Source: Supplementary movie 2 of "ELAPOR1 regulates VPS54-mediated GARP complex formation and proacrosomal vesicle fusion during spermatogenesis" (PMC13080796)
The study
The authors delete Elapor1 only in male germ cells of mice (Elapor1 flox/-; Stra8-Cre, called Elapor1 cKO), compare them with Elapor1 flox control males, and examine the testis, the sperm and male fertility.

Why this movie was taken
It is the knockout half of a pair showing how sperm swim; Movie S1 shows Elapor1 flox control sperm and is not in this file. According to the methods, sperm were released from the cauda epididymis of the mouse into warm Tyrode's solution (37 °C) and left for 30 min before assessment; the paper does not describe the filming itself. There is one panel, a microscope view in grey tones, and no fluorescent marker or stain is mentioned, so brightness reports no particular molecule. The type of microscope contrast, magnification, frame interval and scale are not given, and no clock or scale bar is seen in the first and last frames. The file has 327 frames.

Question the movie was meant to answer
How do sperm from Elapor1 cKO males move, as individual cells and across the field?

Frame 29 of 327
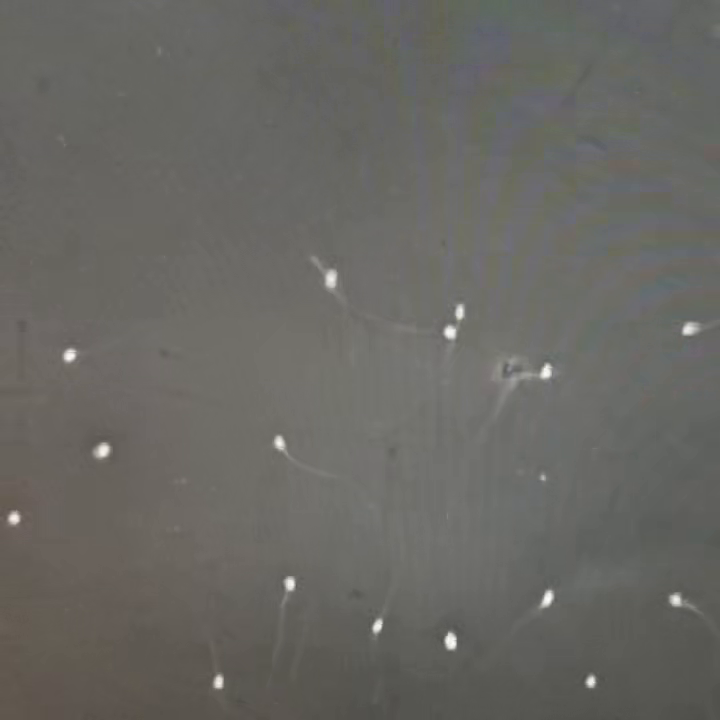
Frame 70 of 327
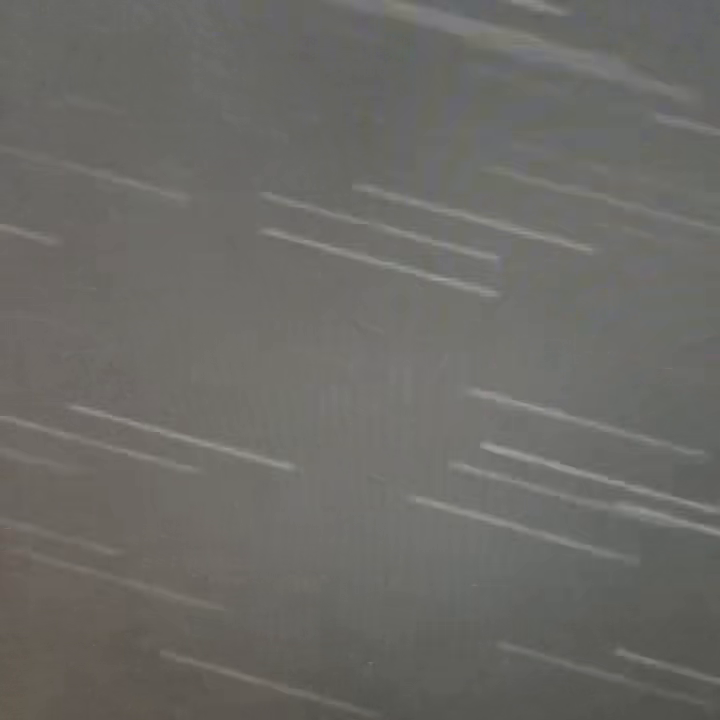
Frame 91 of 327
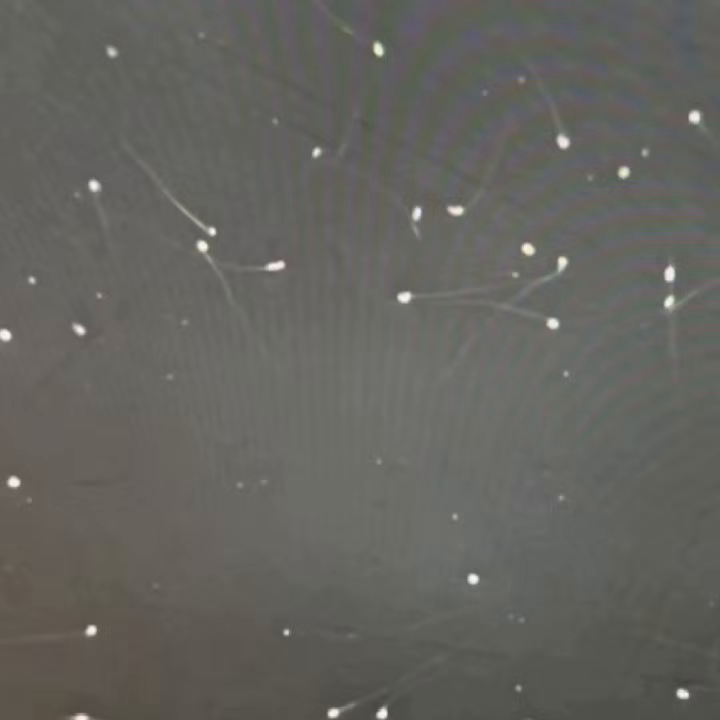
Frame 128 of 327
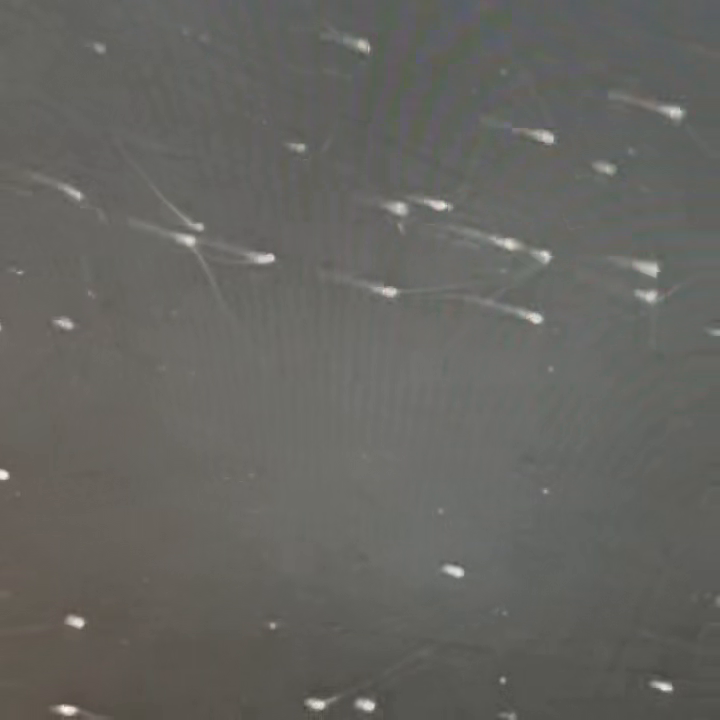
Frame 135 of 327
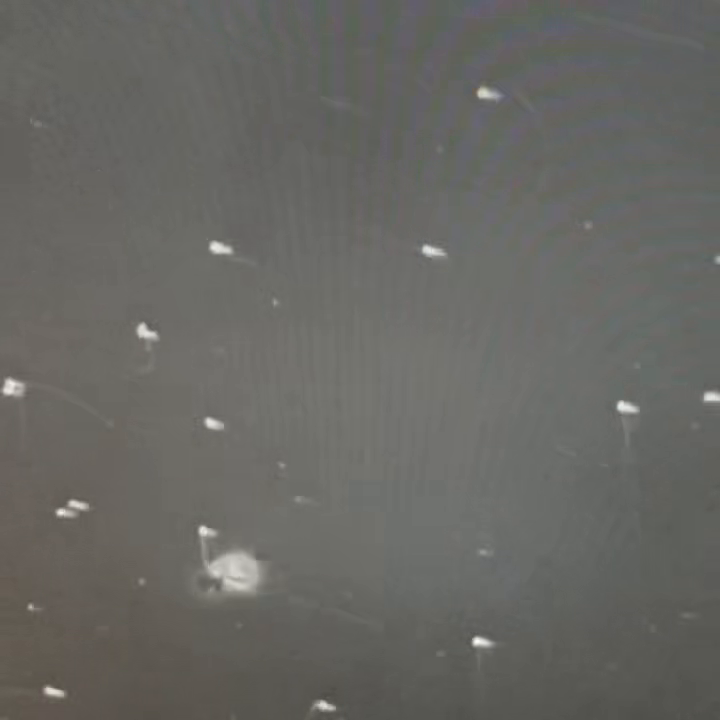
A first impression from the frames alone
Beads, lumps and sharp bends recur at about one midpiece length behind the head. Seen: in the cell at debris, a short straight rod runs from the head to the lump and a faint tail leaves the lump at a sharp angle. The dumbbell is a head and a bead joined by a straight rod of similar length. The loop-tailed cell has a straight proximal segment ending in a small bump where the tail turns back. The lower-left mover carries a bead at a similar distance. By eye this distance is roughly two to three head lengths in each. Established: that fits the mouse midpiece, whose far end is the annulus, where cytoplasmic droplets often sit in cauda sperm and where annulus (septin) mutants bend sharply. Inference: one weak point, from retained cytoplasm or a poor annulus junction, may link the beads, the lumps and the folded tails. Earlier notes treated these as separate oddities. Small droplets are also found in normal cauda sperm, so the frequency relative to controls matters.

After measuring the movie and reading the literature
Sperm tail beads are normal, commoner in controls
The bright beads on a few knockout sperm tails are real, but control sperm in the paired movie carry them far more often and at a steadier distance from the head, so they look like the ordinary leftover droplet and not like a mutant weak point.

Two limits come first. No bend angle was measured in either genotype, and no stain marks the annulus, droplet or mitochondria in these movies. The mechanism is therefore untested; only bead presence, distance and frequency could be checked.

The first reader named four knockout cells with a bead, lump or bend about one midpiece behind the head. Two of the four have a clear bead: the dumbbell and the lower-left mover, whose bead stays near 29 px behind the head while the cell turns. The hook has a faint bump, and the same cell, filmed earlier because the stage returned to that field, shows it nearer (19 against 29 px). The debris cell's lump is foreign matter.

The control movie settles the main claim. The same head-rod-bead shape is on roughly 22 of 37 control sperm in one frame, counted by eye, and on swimming cells over time. An identical detector gave 34 hits among 201 bright spots in control and 3 among 185 in knockout, two of the three at debris. With a wider window the counts are 49 and 10. So beads do not mark the knockout; the stated refuting condition is met for beads. Control beads sit at 40 +/- 3 px (12 cells).

Several results do not flatter this reading. The six knockout features sit nearer the head (30 +/- 5 px, p = 0.006), so they may not all be normal junction droplets, yet their scatter is not greater than control's (p = 0.71). One bead lies at 84 px. The control landmarks were cleaned by eye. And Fig. S2C pictures one knockout sperm of five bent sharply with a vesicle at the bend, about 11 um behind the head by my reading; the one flox sperm beside it is bent too, farther back.

The bead is most likely the cytoplasmic droplet, known on most mouse caudal sperm (PMC3796460) and known to move to the annulus (PMC9941515). That identity is inferred. For the beads nothing is left as new.

A weaker lead remains: in 7 knockout sperm the bright rod ends anywhere from 24 to 46 px, and in one more it starts 36 px behind the head. This fits the paper's disordered mitochondria (Fig. 3C; text), and a GM130 mutant lacks the sheath altogether (PMC5386352). But the mean does not differ (p = 0.09), control rod ends were not measured, tilt is unknown, magnification is assumed equal, and there is one movie per genotype.

Verdict: beads real and ordinary; a shared mutant weak point is not supported.

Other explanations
1. Mutant weak annulus joining beads and bends: about 7%. For: the S2C cKO sperm with vesicle and bend. Against: its bend is only about 11 um behind the head by my reading of the bar, nearer than the midpiece end; the pictured flox sperm is also bent, at about 18 um (1 of 1); beads are commoner in control; only 2 of the 4 named cells have a clear bead, and neither is sharply folded there.

2. Broken or shortened mitochondrial sheath, some cKO beads being displaced mitochondria: about 35%, not exclusive. For: in 7 cKO sperm the bright rod ends at 24-46 px, and one other rod starts about 36 px behind the head; Fig. 3C MitoTracker blobs. Against: rod ends do not differ from control bead distance in location (p = 0.09), only in spread (p = 0.03); rod ends were compared with control beads, not control rod ends; 3 of 7 are 38-46 px, control-like; one beadless control sperm fades near 45 px.

3. Tilt shortens projected distance: likely for some (hook 19 against 29 px). The mover stays near 29 px while turning, but constant tilt is not excluded.

4. Free particles beside tails: likely for some (84 px bead, patch F pair); not the mover, whose bead travels with the cell.

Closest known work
Nearest: PMC3796460 (opened in passages): cytoplasmic droplets on the majority of mouse caudal sperm. Same: common beads in normal cauda sperm. Differs: stained there, unstained here. Left as new for the beads: nothing.

PMC9941515 (opened in passages): droplet moves to the annulus; Odf4-null sperm keep a large droplet and form hairpins (92% against 6%) with a normal annulus. Same: the mechanism the first reader proposes. Differs: here beads are rarer in the mutant.

PMC5386352 (opened in passages): GM130-null globozoospermic sperm lack the mitochondrial sheath; mitochondria sit at the head. Nearest to rival 2. Left as new there: only a possible variable rod length in Elapor1 cKO.

Not opened: PMC12218091 (midpiece formation), PMC4554921 (droplet content).

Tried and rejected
- Loose pair detector: joined rods and neighbours; replaced by a two-bump rule.
- Averaged cKO patches against single control frames: unfair on blur, repeated on single frames.
- Detector limits: it missed the dim hook bump and, in frame 318, put the mover at 30 px, outside the 33-45 window; so the window favours control.
- A check control histogram (111 of 237 pairs at 35-45 px): repeats the same cells and includes chance crossings, so not used as a cell count.
- Three control landmarks whose profile maxima fell near the head or on a crossing (20, 20, 57 px), and several of the 18 profiles, were corrected or dropped by eye, which flatters the control spread.
- Two visits to one field counted as two: rejected.
- Claim that cKO bead distance is more variable: not supported (Levene p = 0.71).
- Bend angles and control rod-end spread: not measured. Annulus, droplet and mitochondria stains: impossible from this movie.

